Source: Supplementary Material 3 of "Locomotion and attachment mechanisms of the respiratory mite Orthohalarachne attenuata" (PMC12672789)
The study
The authors examine the legs and feet of larvae of a mite that lives in the airways of walruses, sea lions and fur seals. They use electron and confocal microscopy, video of larvae on smooth surfaces, and a centrifuge to measure attachment force on several surfaces.

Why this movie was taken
It is an example of the recordings used to analyse walking. A living six-legged larva, collected from a zoo-held Pacific walrus at necropsy, moves freely in a Petri dish under a stereomicroscope (bright field, single view). There is no staining or fluorescent marker; colours are those of the animal and the lighting. The methods give 25 frames per second, so 271 frames would be about 11 s if none were dropped. No clock or scale bar is visible in the frames supplied.

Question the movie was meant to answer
How does the larva move its six legs when walking freely on a smooth surface, and is there a regular stepping pattern?

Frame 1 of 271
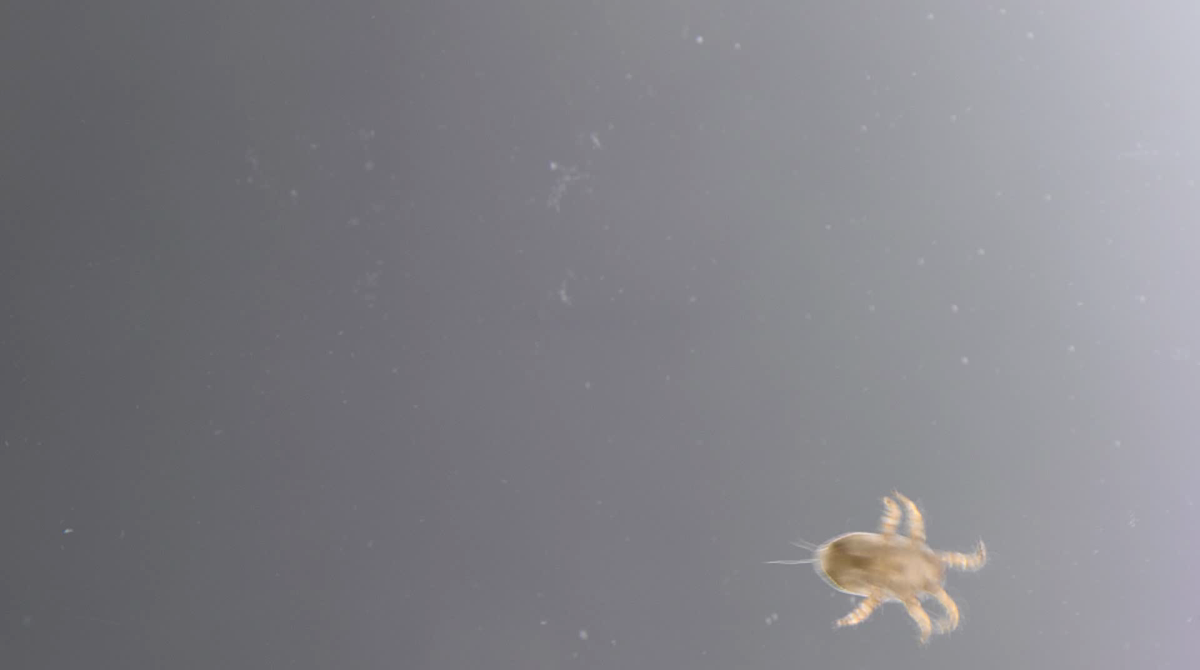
The subject is a larva of *Orthohalarachne attenuata*, the mobile, six-legged stage of a mite whose adults settle in seal and walrus airways. In halarachnids the larva is the main dispersing stage, so it must walk over wet mucosa and hold on against breathing, sneezing and coughing. Each jointed leg ends in a foot with claws and a soft pad: claws can hook into tissue, but on smooth plastic the pad probably provides most of the grip. In mites generally, muscles flex the legs, while haemolymph pressure helps extend some joints. To walk, the larva must alternate stance, when feet hold and push, with swing, when they peel off and reach forward. The movie asks whether six legs do this in a regular order, such as the alternating tripods common in insects.

The larva stands with its legs spread and its front end opposite the long trailing setae of its rounded rear. All six legs arise from the front part of the body, leaving the rear unsupported by legs. Their postures differ between sides: one foreleg reaches ahead while the two legs behind it lie close together, and the opposite three are fanned out, the hindmost angled backward. This asymmetry fits a stride or turn in progress, but one frame cannot show which feet bear load.

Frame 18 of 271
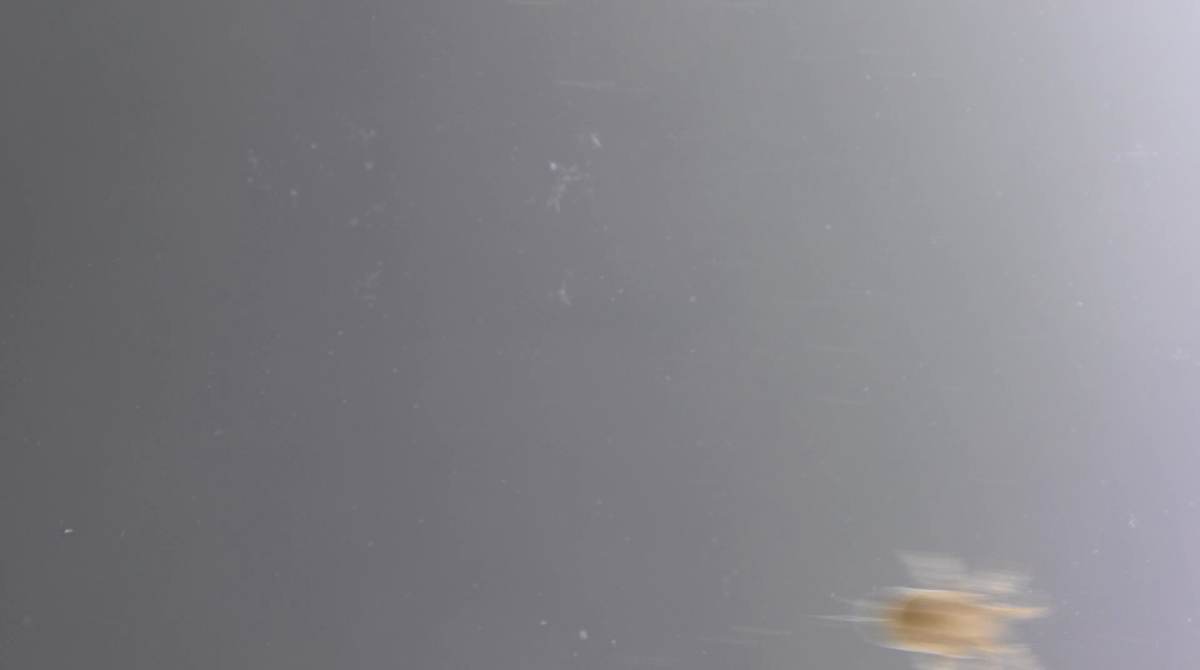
The larva is walking straight ahead. Measured against debris that moves with the dish, it gains a little over one body length in about half a second, while its heading barely changes. Its apparent sideways drift is mostly the dish being shifted, and the final smear is a faster dish movement, not a burst of walking.

On the larva's left side, the middle and hind legs alternately close together and spread apart. When the hind leg angles rearward, near the end of its push, the middle leg has already swung forward; they then exchange roles. This repeats roughly every seven or eight frames, about three or four strides per second. In the early strides the right legs show the mirror-image arrangement, so neighbouring and opposite legs appear to be out of phase, as in an alternating tripod. The right feet then leave view, so this remains tentative. Such antiphase would probably keep some pads attached while others peel free. The asymmetry noted earlier now looks like stride phase, not turning.

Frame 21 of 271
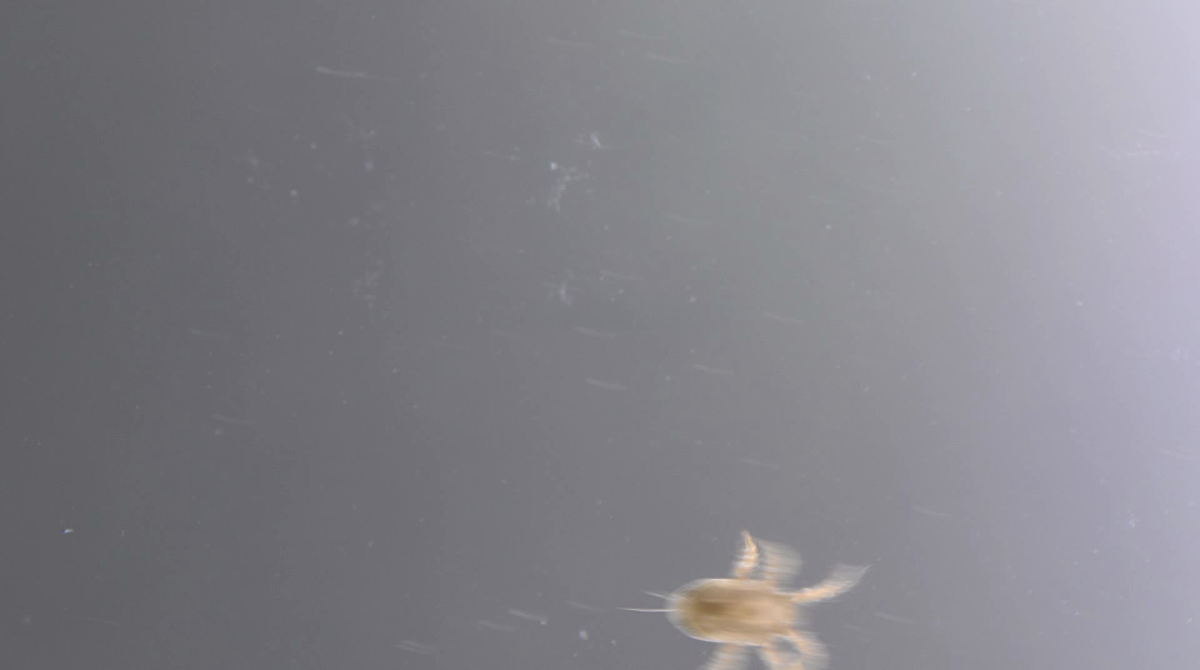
The larva keeps stepping while the dish is pulled quickly backward beneath the lens. Its rearward displacement is transport by the dish, not backing up: its heading stays the same and streaked debris moves the same way.

The blur hints at which feet are planted, because a foot gripping the plastic smears with the debris, while a leg swinging forward partly cancels the dish's motion. The left hind leg becomes sharp in the last two frames as it swings from rearward to nearly upright, closing on the middle leg. The middle leg smears broadly, as expected of a stance foot. The left foreleg also smears, however, so it does not clearly swing with the hind leg as a strict tripod would require. The partly visible right hind leg points rearward, consistent with opposite hind legs being out of phase.

Neighbouring-leg alternation is therefore supported, but the full tripod remains unproven; a back-to-front wave with some overlap is also possible. The dish's motion neither dislodges the larva nor visibly halts its stepping.

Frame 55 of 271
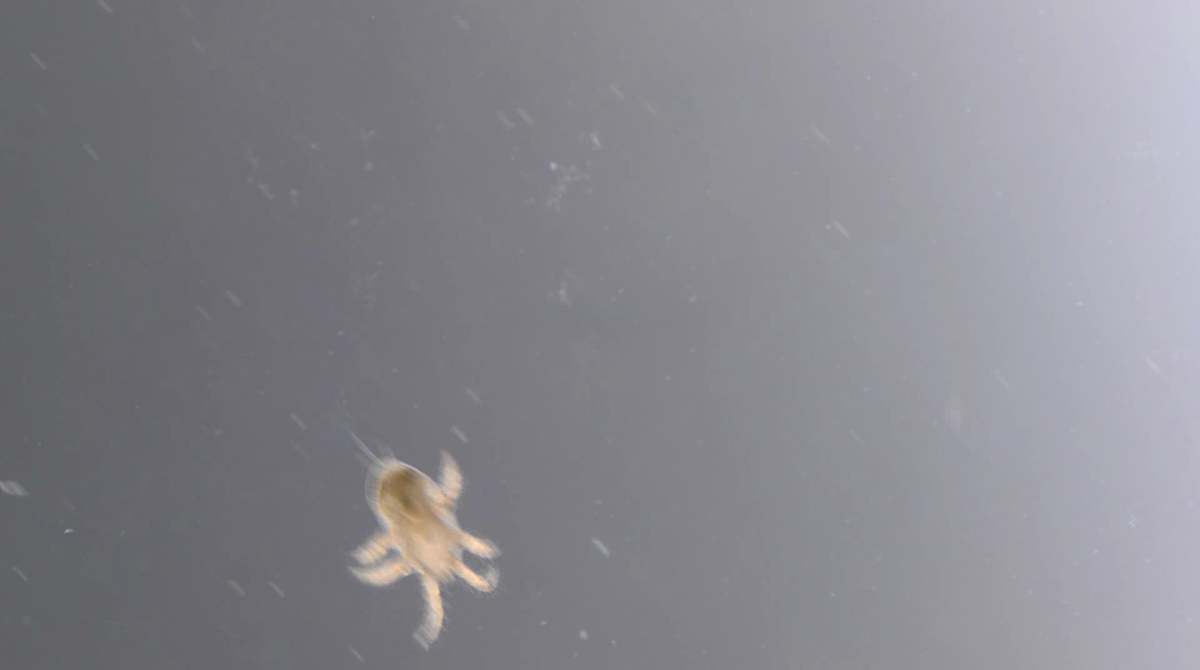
The larva is now steering: it turns about 55–60° to its right while still walking forward, most sharply around frames 32–42. Debris streaks stay nearly parallel across the dish, indicating that the dish is sliding rather than rotating, so the turn is the animal's own. Against a fibre in the dish, the larva advances nearly two body lengths in the last 0.6–0.7 s, no slower than before, so it curves without stopping to pivot.

The turn does not disturb the stepping rhythm. The left middle and hind legs come together at about frames 28, 34, 40, 46 and 52, and the right pair comes together about halfway between, so the two sides alternate with a stride of about six frames, near four per second. The left hind and right middle legs smear together at 45 and 51, and the left middle and right hind legs at 48 and 53, each pair more than the body or debris. That diagonal pairing is what an alternating tripod predicts, although blur shows motion and not which pads are attached.

The right foreleg repeatedly reaches ahead into the new path. The outer legs probably push through somewhat longer strokes than the inner ones, but no clear difference in their sweep settles that here.

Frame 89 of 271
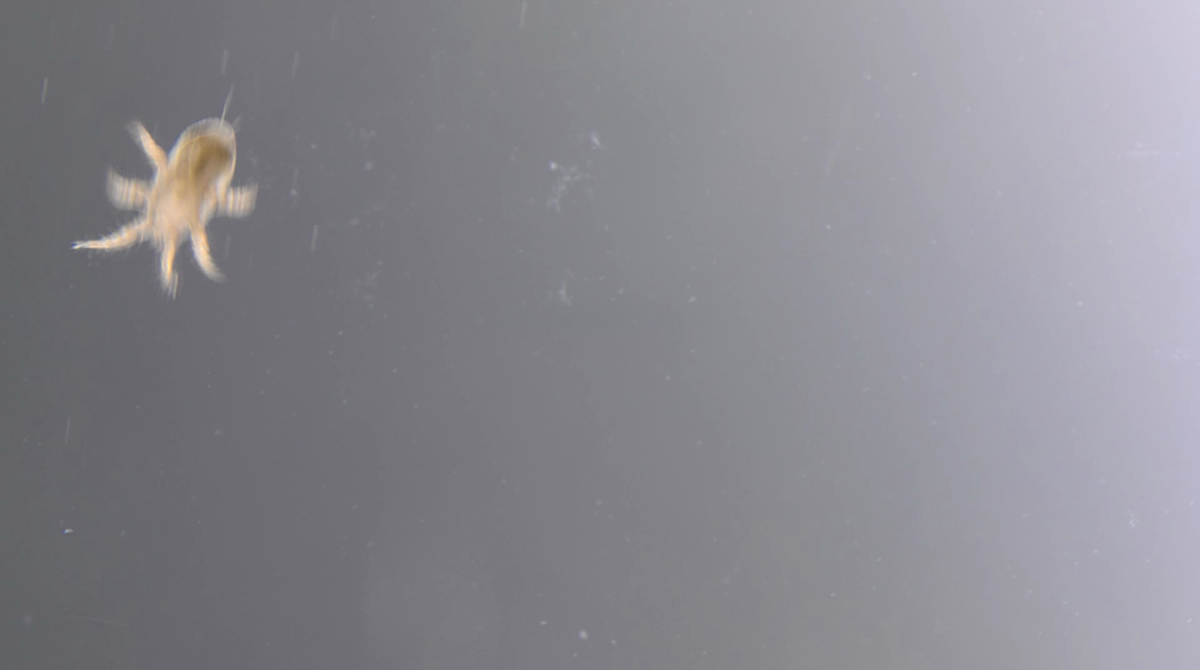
The larva continues its turn to the right, swinging its heading through roughly another 50–60° across about 1.4 s while advancing a little over three body lengths on the dish. The turn is spread over several steps instead of being a sudden pivot. Its net shift toward the tail end in the view is dish transport.

Around frames 71–72 the dish is almost still, so leg blur reports the larva's own movement. The right foreleg and left middle leg begin to sweep at 71; at 72 the left middle and right hind legs smear broadly while the right foreleg is already sharp and stretched forward. The left hind and right middle legs stay sharp. One diagonal set is therefore swinging, with its foreleg a frame or so ahead. At frame 75 the opposite set, left fore, right middle and left hind, smears together instead.

The left middle and hind legs close together at about 58, 64, 70, 76, 82 and 88, with the right pair closing in between. This favours an alternating tripod with staggered timing over a slow back-to-front wave, although attachment itself remains unseen. The right foreleg reaches widely into the turn and probably helps steer.

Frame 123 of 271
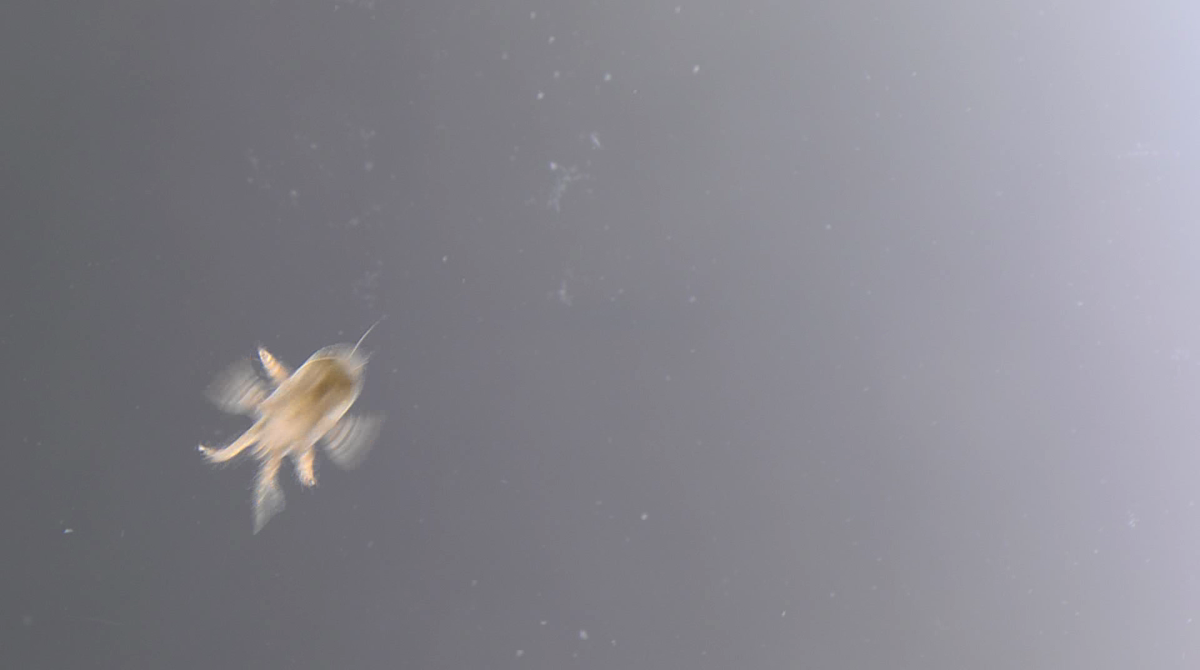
The larva now shows both tripods swinging in turn, as it curves roughly another 15–20° to its right, mostly late in the interval, and advances about three body lengths. When the dish steadies and debris returns to points, blur reports leg motion. At frames 111, 117 and 123 the left fore, right middle and left hind legs smear while the other three stay sharp. At 114 and 120 the opposite set, right fore, left middle and right hind, does the same. One set is probably swinging while the other holds, keeping a triangle of attached pads under the leg-bearing front of the body. The two sets exchange every three frames, so a stride lasts six frames, about four per second.

This regular exchange strengthens the tripod reading over a slow back-to-front wave. Timing within a set is not perfectly uniform: at 116 the left foreleg and left hind leg are beginning to move while the right middle leg is still sharp.

At frame 112 all six legs are sharp, suggesting a brief all-feet-down overlap between swings, since stepping resumes in the next frame. The large shifts before frame 105 are at least partly dish transport.

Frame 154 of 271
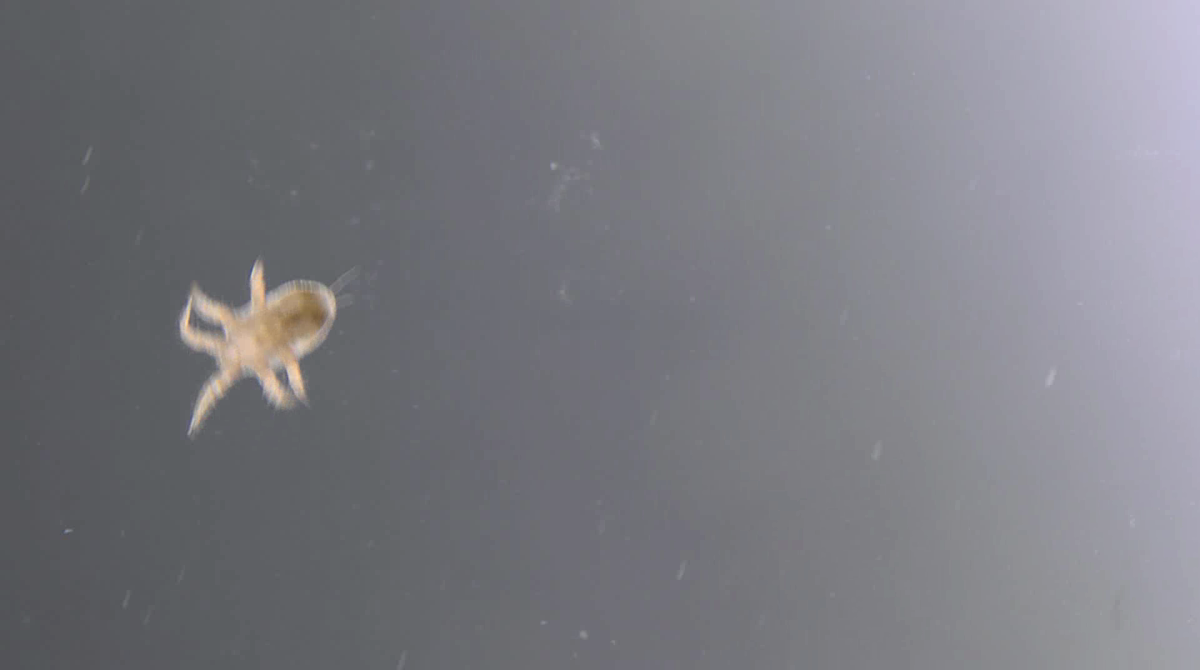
The larva keeps walking at a steady pace, and its two tripods go on exchanging about every three frames. It barely shifts in the view because the dish is being slid backward about as fast as the animal walks. Measured against specks moving with the dish, it advances about two and a half body lengths in the last second. Other specks stay fixed, probably on the optics, so they are no guide to distance.

The right fore, left middle and right hind legs are forward at about frames 128, 134, 139, 146 and 151. The left fore, right middle and left hind legs are forward in between, at about 130, 136, 142, 148 and 154. The stride therefore holds at about six frames, or four per second, over some five cycles. This steady mirror exchange strengthens the tripod reading, although pad contact remains unseen and dish movement mixes into the leg blur.

The heading swings about 20° right by 131, drifts back by about the same amount by 141, and moves right again at the end. The sustained turn has eased into swings to both sides, and the stepping rhythm does not change with them.

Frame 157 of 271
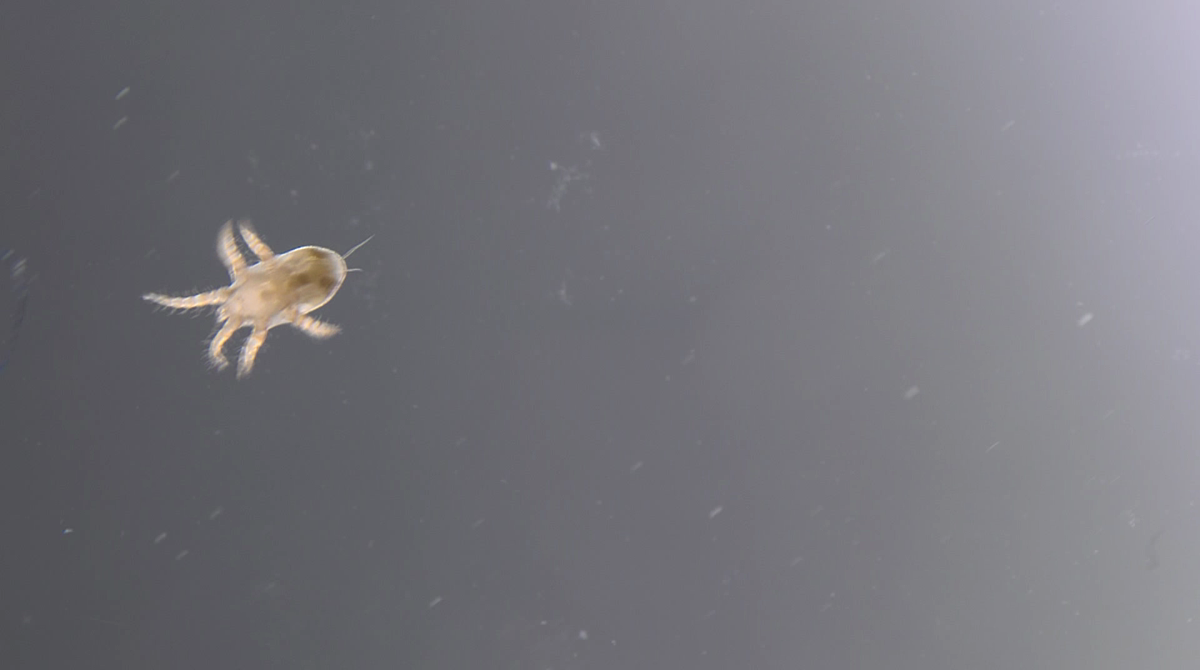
The larva completes one half-stride in about 0.12 s, and here one tripod holds while the other swings forward. The feet of the left fore, right middle and left hind legs shift almost exactly with the drifting debris, so these feet are probably planted on the plastic. Meanwhile the right fore, left middle and right hind legs move forward relative to the dish. The body passes over its three stationary feet by roughly a quarter of a body length, and the left hind leg ends up angled rearward.

The swing is slightly staggered. The right foreleg starts first and is already stretched ahead when the left middle and right hind legs sweep forward together. This supports the earlier suggestion that the foreleg can lead its set, perhaps because it probes the surface and sets direction, as forelegs commonly do in mites. The heading changes by only a few degrees, no more than body yaw would give.

A half-cycle of three frames gives about four strides per second. The tripod is now well supported, although pad contact and load remain unseen.

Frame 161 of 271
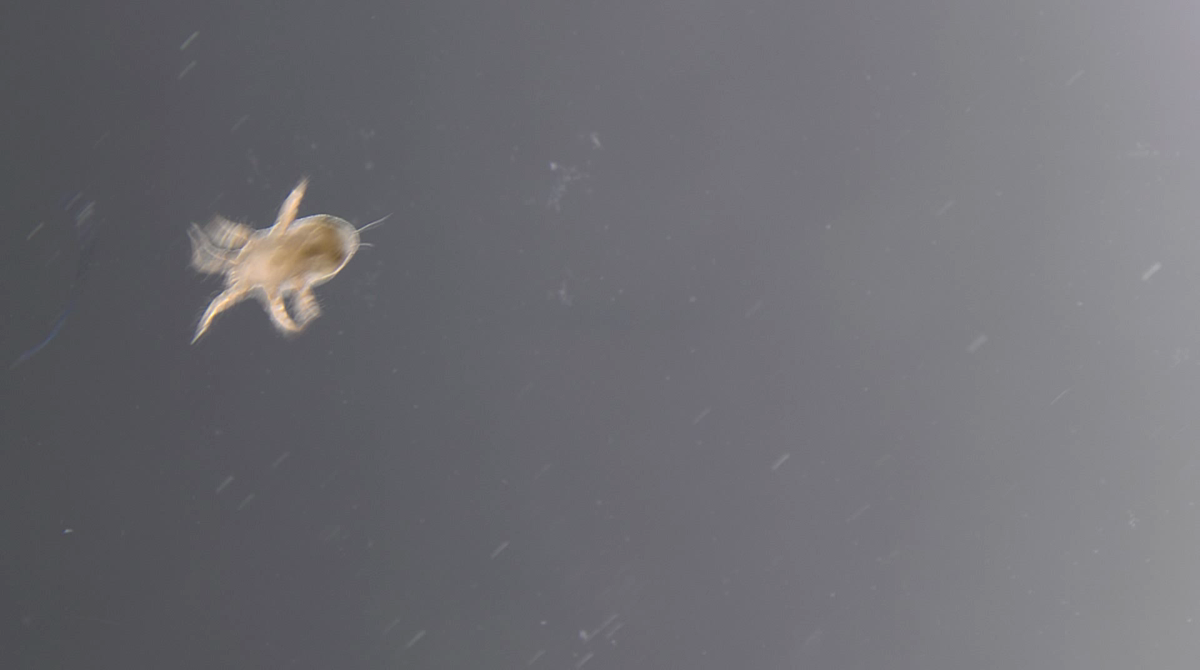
The larva now makes the opposite half-stride, so the two tripods are seen swapping roles in consecutive steps. The left fore, right middle and left hind legs, which held before, swing forward by roughly three-quarters of a body length relative to the drifting debris, mostly within one or two frames. The right fore, left middle and right hind feet shift approximately with the debris, as expected of planted feet, while the body advances over them. The left foreleg begins straightening a frame before its partners sweep, so the early foreleg timing occurs on both sides.

After frame 159 all six feet move roughly with the dish and the body gains little ground, suggesting a brief overlap with both tripods down. Such overlap would probably let fresh pads grip before the old ones peel. The broad smearing of the right fore and middle legs then follows the debris streaks, so it reflects dish transport, not swing. Heading barely changes, and the larva covers just under half a body length in 0.16 s.

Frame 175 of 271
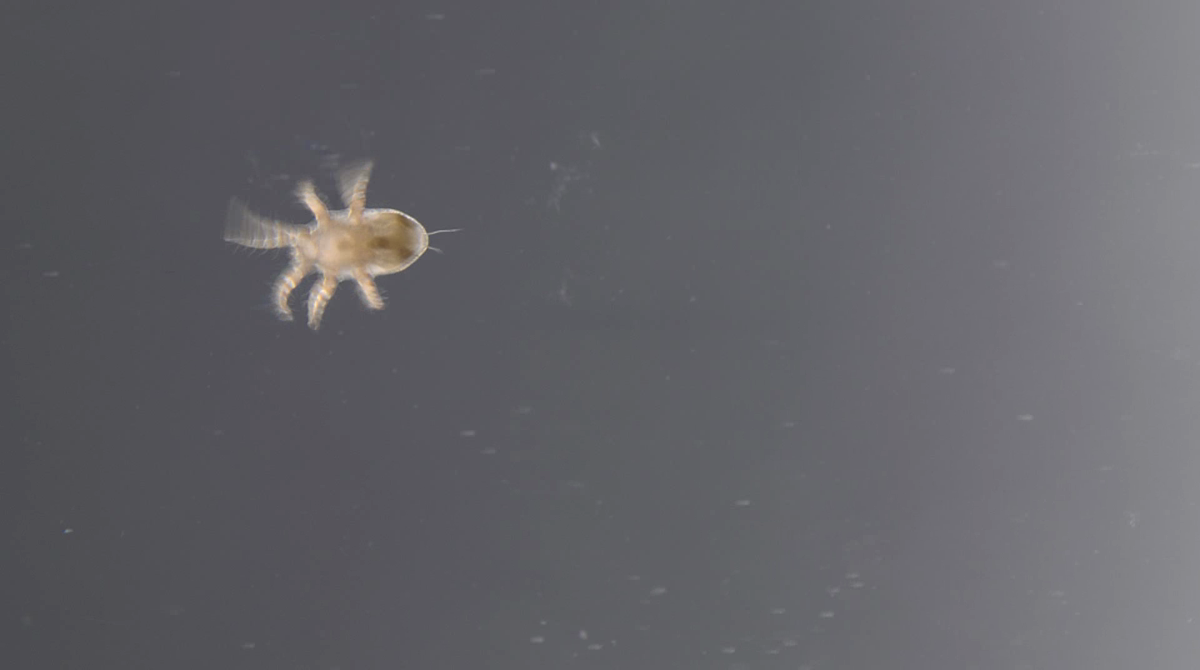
The larva keeps its alternating tripods in step through about two more strides while it steers slightly right. Its heading swings roughly 10–15° by frame 168 and then stays close to that line with small wavers, so neither turning nor straightening out breaks the pattern. The left fore, right middle and left hind legs are forward around frames 161, 166 and 173; the opposite three take over around 163, 170 and 175. That is again about four strides per second, and the larva gains roughly one and a half body lengths on the drifting debris.

The swing within a tripod remains staggered. At frame 168 the right foreleg is already sweeping while the right hind leg still trails. At 175 the right fore and hind legs both smear, whereas their partner, the left middle leg, is sharp and probably already down. The stepping rhythm is therefore shared, but each leg's timing seems somewhat adjustable. The larva probably steers by changing stroke length or direction rather than switching gait, though pad contact is still unseen.

